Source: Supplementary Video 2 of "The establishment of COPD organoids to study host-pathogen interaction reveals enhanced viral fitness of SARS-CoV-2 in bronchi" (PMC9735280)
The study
The authors grow nasopharyngeal and bronchial organoids from adult stem cells of people without lung disease and of patients with chronic obstructive pulmonary disease (COPD), compare their cells and function, and use them to study viral and bacterial infection. A differentiated airway organoid is a hollow epithelial structure with one or sometimes several lumens; basal cells lie on the outside and motile cilia face the lumen.

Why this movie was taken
It is part of the functional description of the bronchial organoids. They are imaged live by micro-optical coherence tomography (µOCT), which gives a cross-section in greyscale from back-scattered light; there is no fluorescent marker. Left panel: organoid from a non-diseased donor. Right panel: organoid from a COPD donor. White arrows labelled 'cilia' point to cilia in both panels. The printed clock runs from 0.0 to 26112.0 ms, about 102 ms per distinct image; each image appears about twice in the file. Scale bar 50 µm.

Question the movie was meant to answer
Can ciliary activity be seen in living bronchial organoids, and how does it compare between non-diseased and COPD organoids?

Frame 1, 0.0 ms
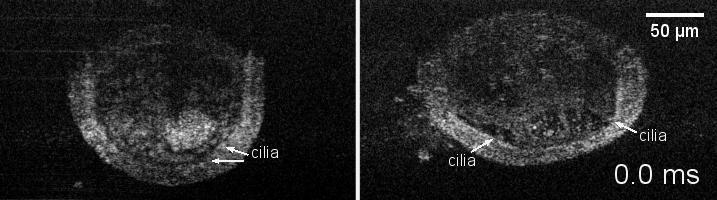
Each organoid is a closed sac of bronchial epithelium: basal stem cells outside, with ciliated and mucus-secreting cells facing the lumen. In airway epithelium generally, dynein motors bend each cilium several to more than ten times a second, and coordinated beating drives mucus along the airway. Here the lumen has no exit, so secretions and shed cells accumulate, and beating can only stir or rotate them. The experiment asks whether cilia move in living organoids, and whether those from a COPD donor, whose disease is linked to poor mucus clearance, behave differently. Images are about 51 ms apart, so beating below about 10 per second should show as a rhythmic flicker at the cilia, while faster beating would be aliased to a lower rate. Movement of the luminal contents gives a second, independent readout.

Both organoids now have an intact-looking wall, roughly 20 µm thick where it scatters strongly; the fainter upper wall probably reflects optics rather than missing cells. The non-diseased lumen holds a dense clump about 40 µm across, probably mucus with shed cells, separated from the epithelium by a darker gap where cilia are marked. The COPD lumen instead contains scattered bright particles, probably cells or debris, lying in darker pockets above its ciliated floor. This difference in contents need not reflect disease, with one organoid each, and a single frame cannot show whether cilia are beating.

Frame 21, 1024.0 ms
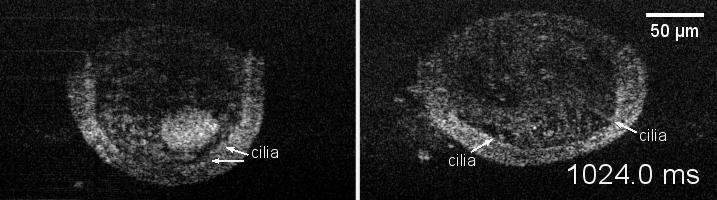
Cilia appear to be beating in both organoids. Light scattered from the marked cilia flickers rhythmically at roughly 8 to 10 cycles per second, along the floor of the non-diseased organoid and at two cell-sized spots in the COPD organoid. The COPD wall and luminal contents lack this rhythm. Beating slightly above 10 per second would look the same at this image interval, and the shape of the stroke is not resolved.

In the non-diseased organoid, the clump's texture already travels away from the marked cilia at about 2 µm/s, while the wall keeps its position. The clump's far edge advances about 3 µm but its near edge stays put or extends slightly, so its section widens from about 42 to 47 µm and its ragged outline becomes a smoother oval. Part of a larger body is probably entering the imaging plane obliquely as ciliary flow carries it along; deformation of soft mucus could contribute.

The COPD organoid's particles keep their places. A faint strand runs from one marked ciliary site into the lumen, where it borders a darker pocket; it may be the edge of a mucus mass. Particles held in viscous mucus could stay put above beating cilia.

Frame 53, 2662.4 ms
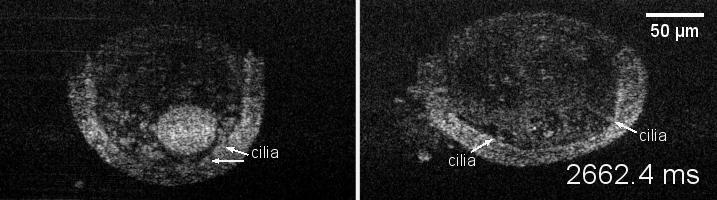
Luminal contents in the non-diseased organoid keep streaming away from the marked cilia, which still flicker at about 9 cycles per second. The clump's texture moves at roughly 2 µm/s, and looser material on its far side moves at a similar speed, turning upward as it nears the opposite wall. Because neighbouring material moves together, a shared flow or a single soft mass of mucus fits better than a clump spinning by itself. The clump's far edge advances about 4 µm while its near edge barely moves, so its section widens to nearly 50 µm. Its pointed end facing the marked cilia, still present at about 1.6 s, is gone by 2.1 s as the outline becomes a smooth oval; new material probably enters the plane on that side. A dark gap still separates it from the steady wall.

In the COPD organoid, the two ciliary spots also keep flickering, at about 9 to 10 cycles per second, yet no particle is transported. Its cilia are therefore active while the contents stay still. The strand at one ciliary site remains in place, faint among the speckle.

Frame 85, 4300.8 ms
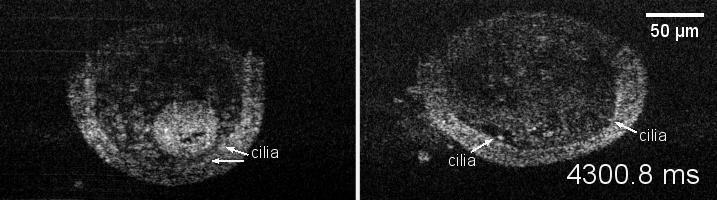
The luminal clump in the non-diseased organoid is carried away from the marked cilia at about 3 µm/s, and deeper parts of it now enter the imaged section. From about 3.5 s, two low-scattering pockets appear inside its lower half. They become more distinct, and by 4.3 s they form a nearly continuous slit about 20 µm long. The far edge advances a few micrometres and the near edge stays roughly where it was, so the section broadens to about 53 µm. Pockets that emerge within the clump while its outline grows fit a larger hollow body moving obliquely through the plane; a cleft opening in sheared mucus is the alternative. They may be fluid-filled gaps between mucus and shed cells.

The clump's roof and floor sides move away from the cilia at nearly equal speed, so it hardly turns within the section. Ciliary flicker at about 9 cycles per second continues beneath it and at the lower part of the opposite wall, so cilia in more than one region probably drive the flow.

The two COPD ciliary spots also keep flickering, while the particles near them stay in place.

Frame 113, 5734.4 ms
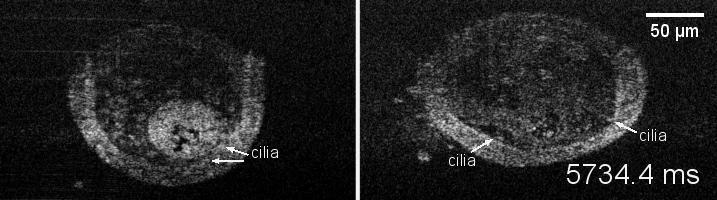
The non-diseased organoid's clump keeps moving away from the marked cilia at about 3 µm/s, exposing new interior as it goes. The slit seen at 4.3 s separates into two pockets, the lower one enlarges by about 5.0 s, and a third appears between the first two and the far side of the clump, so that by 5.7 s a cluster of irregular cavities lies near the centre. The first two pockets both shift about 4 to 5 µm away from the cilia, as the surrounding material does, while growing apart in height. They are therefore carried with the clump and also change shape, either because a different plane of the clump is being cut or because soft material deforms. The clump's near edge does not retreat although its material moves, so further material is probably entering the section on that side. The section broadens to nearly 60 µm and its boundary with the ciliated wall becomes less distinct; contact with cilia is not resolved.

In the COPD organoid, the marked cilia keep flickering and the nearby particles vary in brightness without moving, so ciliary beating there does not transport the visible contents.

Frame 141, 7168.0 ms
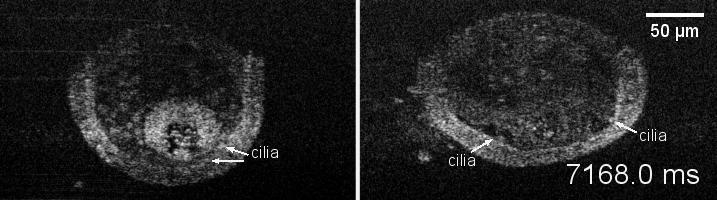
The luminal clump in the non-diseased organoid exposes a larger hollow core as it is carried away from the marked cilia, now at about 4 µm/s. Its upper cavities join into an arch by about 6.2 to 6.5 s, then new cavities open on the side nearer the marked cilia from about 6.7 s, leaving a broken ring around bright granules by 7.2 s. Roof, core and floor side all move at nearly the same speed, so the clump travels as one body with little turning within the section. Its near edge still does not retreat, consistent with more of the body entering the plane there.

The dense shell around this core is now roughly 20 µm thick, similar in thickness and brightness to the epithelium. My description of the clump as mucus with shed cells may therefore be too simple: it could be a cell cluster with its own small lumen, although fluid-filled mucus remains possible.

The COPD organoid's marked cilia still flicker near 9 cycles per second while its particles hold their places.

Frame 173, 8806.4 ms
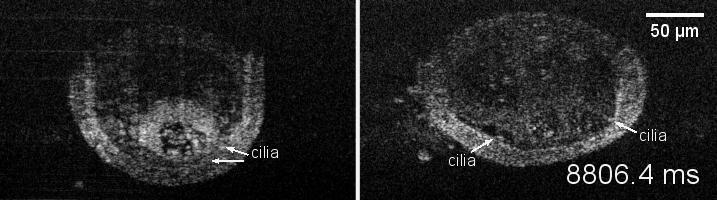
The luminal clump in the non-diseased organoid travels on as one body, and its hollow core is carried with it. Core, roof and far side all move about 6 µm away from the marked cilia, at nearly 4 µm/s, while the near edge hardly retreats and the section widens to about 67 µm. Fresh clump material therefore still seems to enter the plane near the cilia. Small cavities join beneath the granules, and others extend into the shell on the side nearer the marked cilia from about 7.7 s.

The shell is now uneven, about 20 µm thick toward the open lumen but thin and patchy toward the floor. This weakens my suggestion of a cell cluster with a closed lumen. A folded cell sheet or mucus with fluid pockets fits as well.

In the COPD organoid, particles well inside the lumen and those near the floor hold their positions, consistent with viscous or gel-like contents. The marked cilia flicker throughout, so this stillness does not come from cilia having stopped, although their stroke could still be weak.

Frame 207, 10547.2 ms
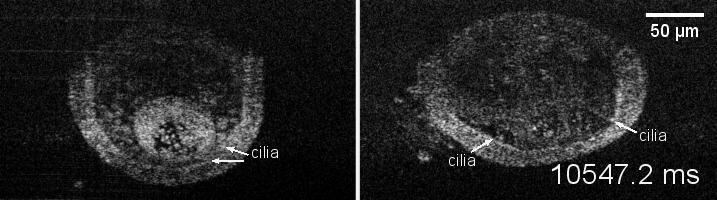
The luminal clump in the non-diseased organoid keeps travelling away from the marked cilia at about 3.5 µm/s, and its core moves about 6 µm with it. The cavities that had spread through its shell toward the marked cilia are largest at about 9.4 s. They shrink from about 9.7 s and are replaced by dense material by 10.2 s, while the granular core remains. Loss of the side cavities without visible movement to the rim fits a new plane of the body entering the section, though closing fluid pockets would look similar. The section is still close to 68 µm wide.

The shell now encloses the core more completely, still thinnest toward the floor. This partly revives the idea of a cell cluster with its own lumen. A narrow dark gap again separates it from the ciliated wall, wide enough for the beating cilia to shear its surface. Material beside the clump on the ciliated side moves slowly down toward the floor, while material on the opposite side rises, so the luminal contents may be circulating as a whole.

The COPD organoid's cilia keep flickering and its contents stay in place.

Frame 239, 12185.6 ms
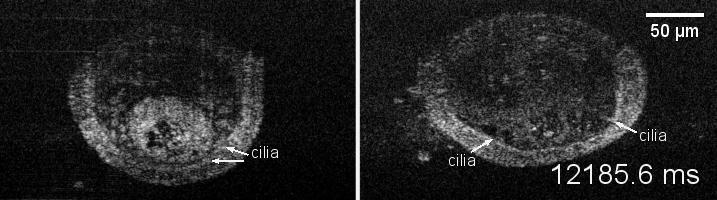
The non-diseased organoid's clump continues across the floor at about 3.5 µm/s, with core and shell moving at the same speed. Dense, granular material replaces the fluid-like gaps on the side nearer the marked cilia, gradually from about 11.4 s. The remaining low-scattering space gathers into two pockets on the opposite side of the core, one above the other, which stay distinct to 12.2 s. The far edge advances about 4 µm, and the near edge now begins to retreat by a micrometre or two. The clump's section, about 70 µm wide, has therefore nearly stopped growing, as expected if the widest part of the body is now in the plane. Travel through the plane can explain the new interior; because the granules keep pace with the shell, granules merely settling in fluid is less likely.

Bright granules in a dark space resemble shed cells in fluid, perhaps inside a small lumen, but the clump's identity remains open.

The COPD organoid's two ciliary spots still flicker at about 9 to 10 cycles per second, and its particles do not move.

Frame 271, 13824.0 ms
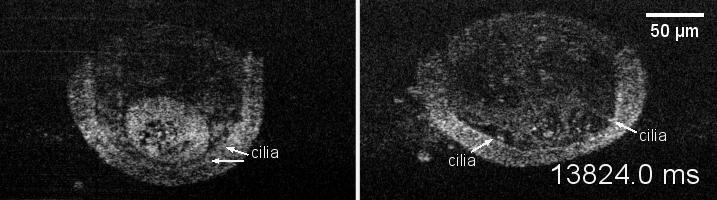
The non-diseased organoid's clump slides along the epithelial floor as one body, carrying its core with it. Both of its edges and its internal texture move together away from the marked cilia, the texture at about 3.5 µm/s, while heights barely change. The edges move somewhat less, 3 to 4 µm in all, so some material still enters on one side and leaves on the other. Flow driven by the beating cilia probably carries it: contents between the clump and the ciliated wall descend toward the floor while contents beyond the clump rise along the opposite wall.

Some internal change continues. The two fluid-like pockets hold until about 12.7 s, then become smaller and more broken up among granules by 13.8 s, and a small new cavity opens nearer the marked cilia from about 13.6 s. A shift of the imaged plane through the clump or rearranging granules could explain this. The dark gap beside the ciliated wall is clearer from 12.7 s.

The COPD organoid's marked cilia still flicker, while the granules in the dark pockets beside them stay put.

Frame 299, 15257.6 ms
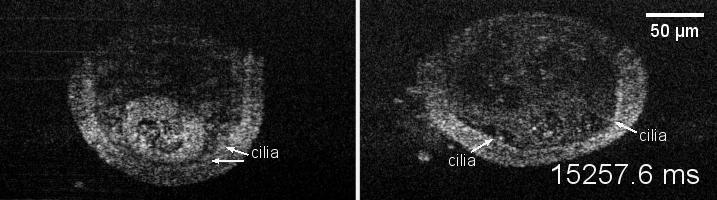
The non-diseased organoid's clump still travels over its floor at about 3.3 µm/s, carried by flow from the beating cilia. A bright spot on its shoulder farthest from the marked cilia is a good tracer: from about 13.9 s it moves steadily 6 to 7 µm farther from those cilia at almost constant height. Both clump edges shift the same way, the near one by about 4 µm. Roof and floor sides keep similar speeds, which fits carriage of the whole body more than turning, although the far side now begins to rise slightly.

The core's lower pocket on the far side fills with granules by about 14.8 s, leaving a crescent-shaped space under the roof and another pocket toward the marked cilia. The roof also develops a notch on that side, so the section is not that of one unchanging rigid body. Passage of the body through the plane or deformation of soft material could explain both changes.

The COPD organoid's cilia continue their rhythmic flicker, and nearby particles and dark pockets keep their places.

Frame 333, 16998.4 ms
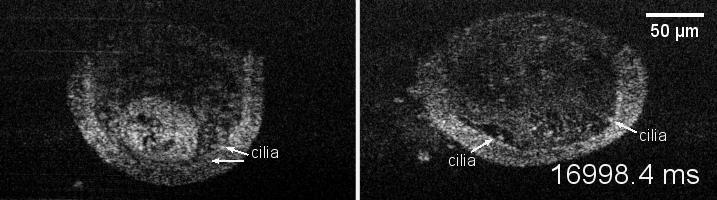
The non-diseased organoid's clump moves on at about 3 µm/s, and it now presents a more solid section. Its edge facing the marked cilia retreats about 5 µm, and the fluid-like gap there becomes clearer. Material in that gap streams down toward the floor and away from the cilia at about 3 to 4 µm/s, so the flow is not confined to the clump.

The core breaks up while the clump moves. The crescent under the roof loses its end nearer the marked cilia by about 16.4 s, and by 17.0 s only a few small pockets remain on the far side. The roof notch persists to about 15.8 s and then gives way to a smooth dome, while the bright shoulder spot rises a few micrometres and fades by about 16.2 s. Simple sliding cannot explain losing these features together; movement of the body through the plane fits best, although soft material closing its pockets remains possible. The far side now rises faster than the near side, a first hint that the clump is beginning to turn with a wider circulation.

In the COPD organoid, the marked cilia keep flickering; the contents show no transport.

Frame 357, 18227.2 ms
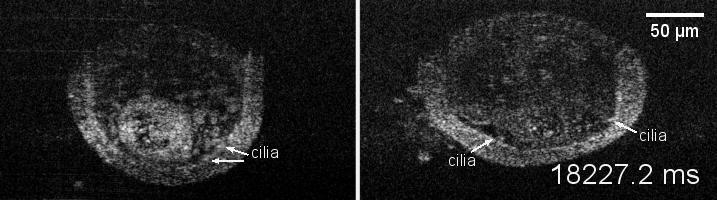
The non-diseased organoid's clump is carried along its floor and begins to turn slowly with the surrounding fluid. Its floor side moves away from the marked cilia at about 3.5 µm/s, its roof at only 2.3 µm/s, and its far side rises while its near side hardly does. These differences amount to a rotation of about 3 degrees per second. The lower pockets in its core persist and shift about 4 µm, matched by retreat of the near edge, so little new interior enters the section. The upper pocket lags, as expected from the slower roof, and varies in shape.

Rounded bodies roughly 10 µm across become clearer between the clump and the ciliated wall. They are probably shed cells or mucus globules. One beside the clump's shoulder holds its place from about 17.8 s as the clump retreats, while material nearer the wall descends toward the floor.

The COPD organoid's cilia still flicker without moving the contents beside them.

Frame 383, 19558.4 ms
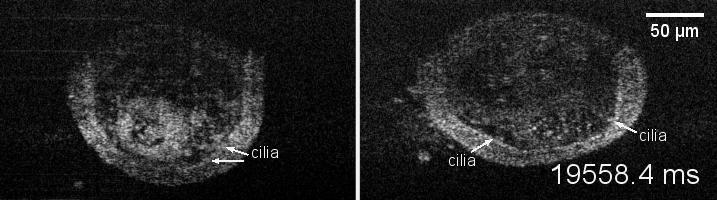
The non-diseased organoid's clump keeps moving, now partly upward along the opposite wall as well as away from the marked cilia. Its texture travels at about 3.4 µm/s, and its far side rises at about 3 µm/s while its near side stays level, so the clump turns with the circulating contents. Its outline moves less than its texture, a few micrometres at each edge, because it is also nearing the opposite wall and changing shape. Its separate core pockets link by about 18.9 s into a low-scattering crescent cupping dense granular material. Its lower arm becomes a thin slit, and its upper part is again distinct at 19.6 s. Passage through the plane or deformation under flow could each produce this.

The rounded body beside the clump's shoulder still barely moves as the clump edge withdraws. It may lie near the slow centre of the circulation, since material closer to the ciliated wall descends at about 3 µm/s.

The COPD organoid's marked cilia flicker as before. The dark gap at one of them varies only with this flicker and the speckle, and the particles stay in place.

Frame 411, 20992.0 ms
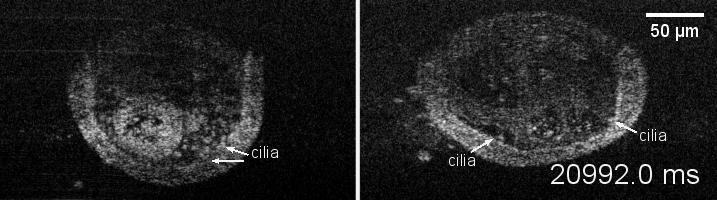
Luminal contents in the non-diseased organoid are now visibly circulating. Material runs along the floor away from the marked cilia at about 4 µm/s, rises along the opposite wall at nearly 5 µm/s, and descends beside the marked-cilia wall. The clump turns with this swirl at about 5 degrees per second: its floor side moves away from the marked cilia twice as fast as its roof, and its far side rises at about 4 µm/s. Its near edge retreats several micrometres, and its section becomes rounder.

Its core also keeps changing. An upper pocket opens from about 20.0 s and joins the far-side cavity into an arch over the granules by 20.5 s, while the lower slit fades by 21.0 s. Turning carries the far-side cavity upward, but loss of the lower slit suggests that the plane through the clump changes too.

The rounded body beside the clump's shoulder, which earlier held still, now follows the retreating edge by several micrometres, as the shared flow would carry it.

The COPD organoid's cilia keep flickering near 9 cycles per second, but no comparable circulation appears there.

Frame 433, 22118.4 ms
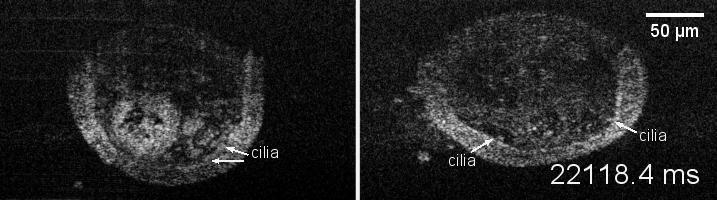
Ciliary flow in the non-diseased organoid keeps the whole luminal content circulating, along the floor away from the marked cilia, up the opposite wall and down on the ciliated side. The clump turns with it at about 6 degrees per second. Its edge nearer the marked cilia retreats about 3 µm. The rounded body at its shoulder moves about 5 µm the same way and a similar distance toward the floor, which is the direction of the swirl at that place. Shared flow explains this without a physical link, and a thin dark gap still separates the two.

Close to the marked cilia, scattered round granules give way from about 21.6 s to elongated, curved bands with fluid-like gaps between them. These may be mucus strands drawn out by shear, or a folded cell sheet entering the section.

Inside the clump, the far-side pocket enlarges while the pocket nearer the cilia changes little, so its shell thins there; deformation or a change of plane probably adds to the turning.

The COPD organoid's cilia still flicker above contents that do not move.

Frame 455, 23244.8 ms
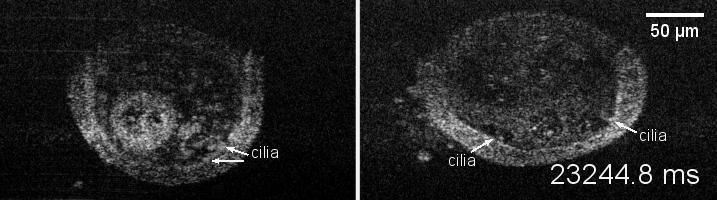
The circulation in the non-diseased organoid continues at the same pace, with the clump both turning and rising along the opposite wall. Its far side climbs at nearly 5 µm/s, its floor side moves away from the marked cilia at about 4 µm/s, and its roof moves at less than half that speed. Its near edge retreats about 3 µm. Its lower pocket closes by about 22.3 s, leaving that half solid, while the pocket nearer the cilia briefly enlarges and then shrinks by 22.7 s. A shift of the imaged plane or fluid shifting within soft material could explain this.

Between the clump and the ciliated wall, a bright granule appears by 22.3 s, drifts about 3 µm toward the clump by 23.0 s, and then fades. The rounded body moves a similar distance the same way, supporting shared flow. The curved bands partly break into granules and are elongated again by 23.2 s; a fixed folded cell sheet therefore seems less likely than shifting mucus and debris.

In the COPD organoid, the marked cilia flicker and the particles hold their positions.

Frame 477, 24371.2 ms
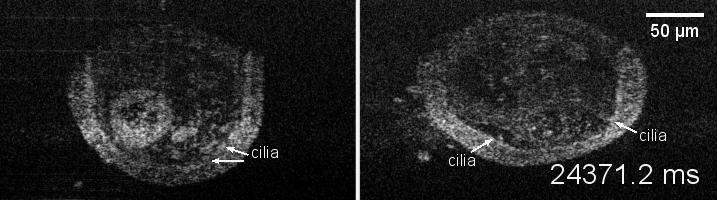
The non-diseased organoid's clump still turns with the luminal swirl at about 6 degrees per second, and its near edge retreats 3 to 4 µm. Its two separate core pockets extend toward each other, forming a low-scattering arch over dense granules by 23.8 to 24.0 s. By 24.4 s granules partly fill the arch again, leaving irregular pockets. A similar arch formed at about 20.5 s. The clump turns steadily one way in between, by roughly 20 degrees, so rocking does not explain the repeat; a changing plane through an irregular core, or soft material deforming, fits better.

The rounded body moves about 4 µm toward the clump and 2 to 3 µm toward the floor, in the direction of the flow, which reaches about 5 µm/s beneath it. The bands beside the marked cilia break into granules by about 23.6 s, as loose mucus and debris would.

The COPD organoid's marked cilia keep their rhythmic flicker, while its particles still show no directed transport.

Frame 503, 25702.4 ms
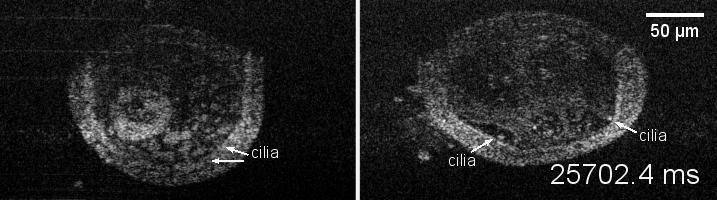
Flow along the floor of the non-diseased organoid, driven by cilia that still flicker at about 9 cycles per second, now reaches nearly 6 µm/s and carries the body beside the clump. This body moves steadily, about 8 µm, to tuck beneath the clump's shoulder, and flattens from a rounded lump into an elongated one. The clump's near edge stays within about 1 µm, so the body does not simply follow the clump; shared flow moves both, faster near the floor, and the flattening suggests soft mucus or turning.

The clump keeps turning with the swirl. Its underside moves away from the marked cilia at almost 5 µm/s and rises 4 to 5 µm in all, while its roof hardly moves. Its floor-facing shell becomes a thinner, sharper arc around a granular core, consistent with this turning plus a change of plane or deformation. Bands beside the marked cilia are again scattered granules.

The COPD organoid's cilia still flicker, but its contents do not circulate. With one organoid each, this difference cannot be assigned to disease.

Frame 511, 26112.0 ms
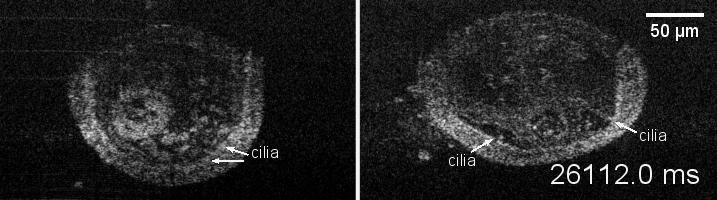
Cilia keep beating in both organoids to the end, but only the non-diseased contents circulate. In these 0.4 s its clump as a whole moves about 1 µm or less, yet it still turns: its floor side moves away from the marked cilia and its far side rises, at about 3 µm/s each, while its roof moves slightly the opposite way. Material along the floor beside the marked cilia streams away at 5 to 9 µm/s, and the elongated body under the clump's shoulder breaks into granules, as loose mucus and debris would. The fastest flow lies next to the ciliated floor, as expected if cilia drive the swirl.

In the COPD organoid, faint strands still border the darker pockets at the marked ciliary sites, as they did earlier, and the granules in those pockets keep their places. The strands are probably edges of a mucus mass attached near, or reaching, the ciliated wall. Small changes in their brightness match speckle and ciliary flicker and do not show the strands being pulled.

Ciliary flicker is therefore present in both donors' organoids, at similar apparent rates, while transport is seen in only one. Stroke strength and any COPD defect cannot be judged from this pair.

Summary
Each bronchial organoid encloses a lumen with motile cilia facing inward. With no outlet, beating can only stir, roll or shift trapped mucus and shed cells.

Cilia flicker rhythmically in both organoids. In the non-diseased one this occurs at about 9 cycles per second along roughly 25 µm of floor at the marked cilia, and in several other patches around the lumen. In the COPD section it is clear at the two marked sites, each 7 to 9 µm across, at about 8.7 and 9.5 cycles per second.

In the non-diseased organoid, a dense clump is carried away from the marked cilia from the start, its texture moving at 2 µm/s and then 3 to 4 µm/s. Its section widens from about 42 to 70 µm by 12 s and exposes a hollow, granular core from 3.5 s, then shrinks to about 50 µm, as expected if a larger body passes obliquely through the plane; soft material could also deform. From about 17 s the contents visibly circulate within the section: along the floor away from the marked cilia, up the opposite wall and down on the ciliated side. The clump turns with this swirl at up to about 6 degrees per second and ends about 45 µm from its starting position. The wall stays in place.

The COPD contents do not move. Granules sit in two darker pockets, about 25 to 35 µm across and bordered by persistent strands, and drift less than about 0.1 µm/s.

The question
The movie shows ciliary activity in both organoids. Individual strokes are not resolved, but the flicker at the arrowed cilia is rhythmic, local and nearly absent from the COPD wall and contents. The images at 0.0, 7168.0, 15257.6, 20992.0 and 26112.0 ms also show sustained transport in the non-diseased lumen.

Apparent rates are similar, about 8 to 10 Hz. At 51 ms per image the limit is about 9.8 Hz, so true rates of 10 to 11 Hz, or higher, could appear the same. This matters because published bronchial values include 11 Hz without COPD and 8 Hz with COPD (PMC8469815), and 18 Hz in control cultures (PMC5799192).

The clear differences are that the COPD section has fewer flickering patches and no visible transport. That could reflect sparser cilia, stiffer mucus, weaker or poorly coordinated strokes, or where the section was cut. With one organoid per group, the movie cannot establish a COPD defect.

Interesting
1. COPD cilia beat beneath immobile contents, so here the failure of transport is not simply stopped cilia. This is fairly certain for this organoid; the cause is not. Gel-like mucus or too few cilia are the leading guesses. Bead microrheology before and after a mucolytic, with high-speed imaging and acetylated-tubulin staining in several donors, would separate them.

2. The non-diseased contents swirl together at only 3 to 6 µm/s. In flat bronchial cultures, mucus can swirl like a rigid body at about 200 µm/s at the edge of the dish (PMC5799192). The small closed lumen, heavy load or poorly aligned cilia could explain the slower flow. Injected beads, fast volumetric imaging and basal-body polarity staining would test this.

3. The clump's shell and granular core travel together. It could be a detached epithelial cluster with its own lumen, or mucus holding fluid and shed cells. I am unsure, because the shell thickness varied. Fixing imaged organoids and staining for EPCAM, acetylated tubulin, MUC5AC and DNA would distinguish these.

